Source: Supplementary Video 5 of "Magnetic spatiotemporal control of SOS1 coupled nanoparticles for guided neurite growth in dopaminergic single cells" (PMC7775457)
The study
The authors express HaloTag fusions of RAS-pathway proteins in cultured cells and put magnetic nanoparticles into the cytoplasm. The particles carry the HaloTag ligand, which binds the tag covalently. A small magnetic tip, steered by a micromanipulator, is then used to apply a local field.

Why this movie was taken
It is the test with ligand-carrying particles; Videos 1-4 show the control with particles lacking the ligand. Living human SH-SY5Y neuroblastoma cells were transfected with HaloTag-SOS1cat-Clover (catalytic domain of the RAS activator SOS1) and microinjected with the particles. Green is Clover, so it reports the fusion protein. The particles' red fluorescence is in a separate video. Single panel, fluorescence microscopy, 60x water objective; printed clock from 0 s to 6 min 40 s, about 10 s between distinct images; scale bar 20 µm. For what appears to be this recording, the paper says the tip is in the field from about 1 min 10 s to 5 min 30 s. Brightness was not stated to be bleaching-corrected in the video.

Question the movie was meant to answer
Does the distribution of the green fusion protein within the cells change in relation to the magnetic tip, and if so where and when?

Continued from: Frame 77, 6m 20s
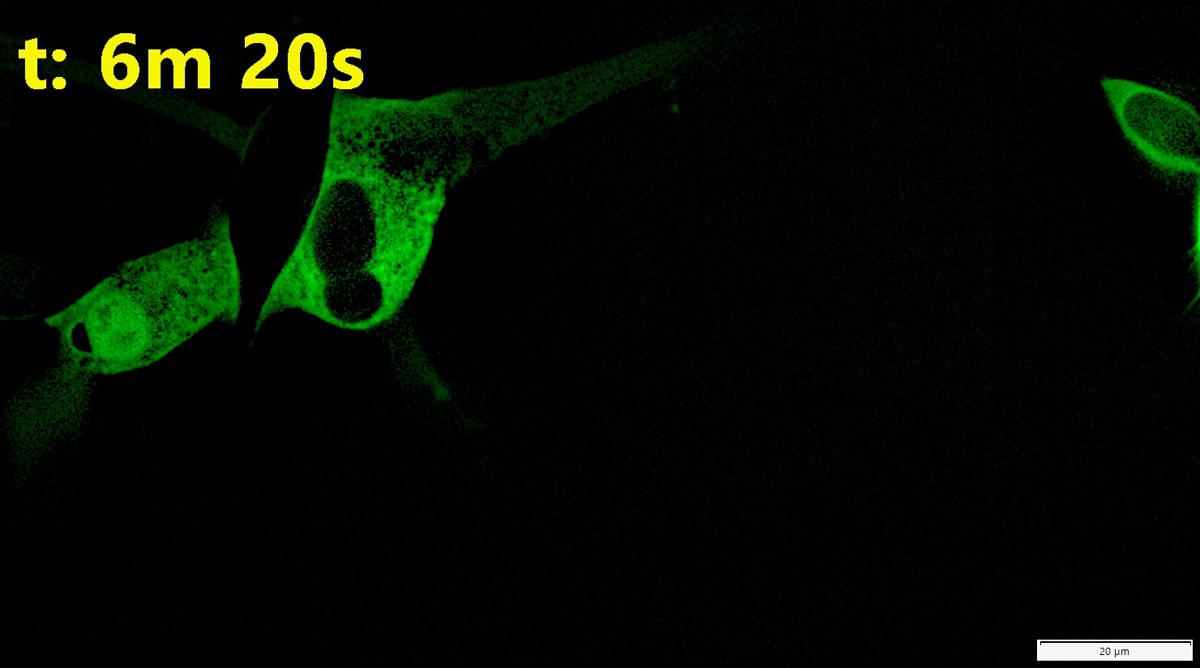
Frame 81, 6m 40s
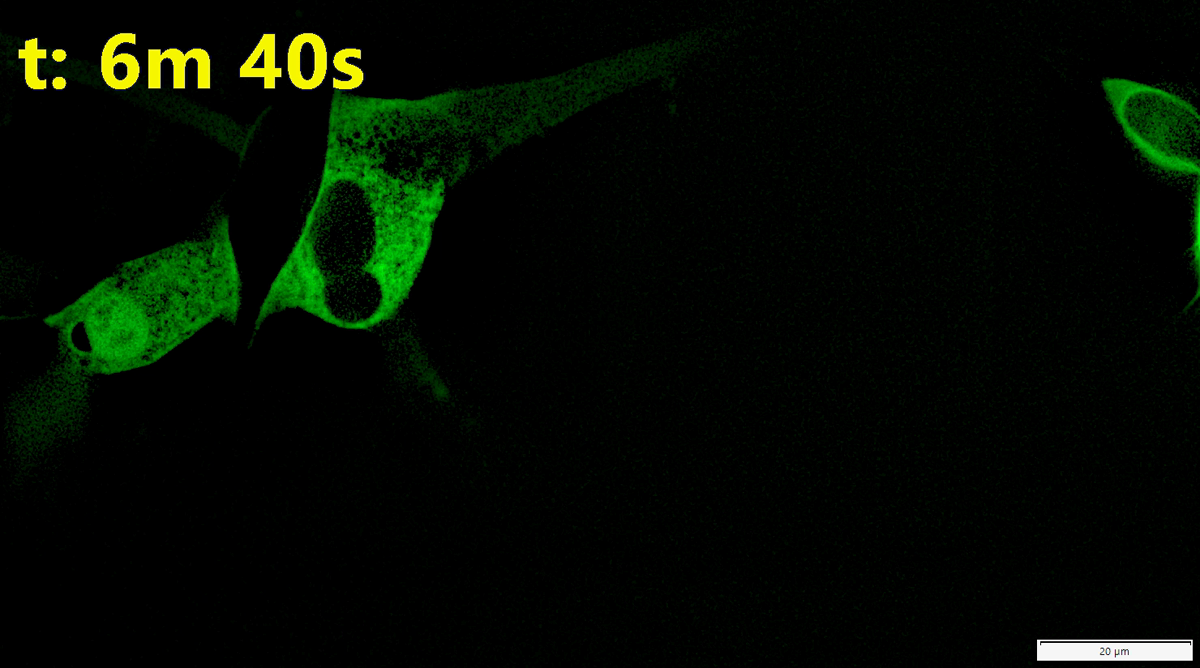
SOS1cat changes little over these last 20 s. The central cell's flank below the process base keeps about the same contrast with the opposite side, still higher than at the start. The spot near the end of the faint process is dim but distinct, at somewhat under half its peak. The nucleus still excludes most of the fusion, and the left neighbour has never formed a clear edge pool of it.

Overall, the movie supports a modest redistribution in one cell. A flank already bright at the start gained relative to the opposite side, slightly while the tip was distant and mainly from about 3 min 10 s as it approached, peaking near 4 min; the process end followed and peaked near 4 min 40 s. Both relaxed as the tip moved off, then stayed partly enriched. The paired particle recording shows particles at the same places and times, so slow transport of particle-bound fusion, against a large unbound pool, is the best explanation. In the control recording, particles without ligand pile up just as strongly while the fusion keeps its distribution, which argues against focus or bulk displacement of cytoplasm. The neighbour did contain particles, and they moved to its facing edge, so its lack of response needs another reason, such as too little fusion bound to them. RAS activation was not measured.

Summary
SOS1 activates RAS where the two meet at membranes. This catalytic fragment lacks most normal targeting, so a magnetic particle bound through HaloTag is meant to carry it, against a large pool of freely diffusing fusion. At 0 s SOS1cat fills the central cell's cytoplasm, is scarce in its nucleus, and is already somewhat brighter at the outer margin of the flank below the long process. That asymmetry rises only slightly until 2 min 50 s, grows from about 3 min 10 s as the tip comes nearer, and peaks near 4 min. By then this flank is about a fifth brighter than the opposite one, from near equality, and the opposite flank has lost signal beyond bleaching. A spot near the end of the faint lower process appears near 3 min 50 s, peaks at 4 min 40 s–4 min 50 s, smears by 5 min 30 s and remains at under half its peak at 6 min 40 s. The left neighbour forms no clear edge pool of fusion. General dimming is similar in both cells and is probably bleaching.

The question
Yes, modestly, in one cell. Compare the central cell's two flanks at 0 s, 2 min 50 s and 4 min, and the process end at 3 min 20 s, 4 min 40 s and 6 min 40 s. In the paired particle recording, the tip comes within about 30 µm of the flank and 10–12 µm of the process end at 3 min 50 s–4 min, and particles accumulate at both sites, several times more strongly on the flank than the fusion does. Particle-bright structures outside the transfected cells give almost no Clover signal, so this is not leakage between channels. Reversal begins as the tip moves off, mostly by 5 min 20 s, and then stalls, leaving a partial asymmetry. In the control recording with ligand-free particles, particles shift just as far and return, yet the fusion's distribution stays flat. Together these make carriage by ligand-bound particles the best explanation, and a focus change alone unlikely. Most SOS1cat does not relocate, the comparison rests on one recording of each kind, and RAS activity is not reported.

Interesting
First, a thin thread below the long process lengthens toward the tip by a few micrometres by 4 min, and further near 5 min in the particle recording, carrying particles and a little fusion. Trapped particles may be pulling out a membrane tube. I am fairly sure of the growth, not its nature. A membrane dye and an actin marker would help.

Second, the left neighbour's particles gather at its facing edge and later disperse, yet its SOS1cat does not follow clearly. Its nucleus is also full of Clover while particles stay out. Cleaved Clover, free of HaloTag, could explain both; so could too few bound molecules, with entry at mitosis or a leaky envelope explaining the nucleus. The difference is clear; the cause is unknown. Blotting for fragments and an envelope marker would test it.

Third, the central cell's upper body drifts about 1.2 µm toward its left neighbour, away from the tip, while its lower-left foot stays nearly fixed. The drift starts around 2 min 50 s and continues after withdrawal, so a direct pull does not explain it; contraction or loosening adhesion could. I am sure of the shift, not its cause. An adhesion marker and a nonmagnetic tip would help.

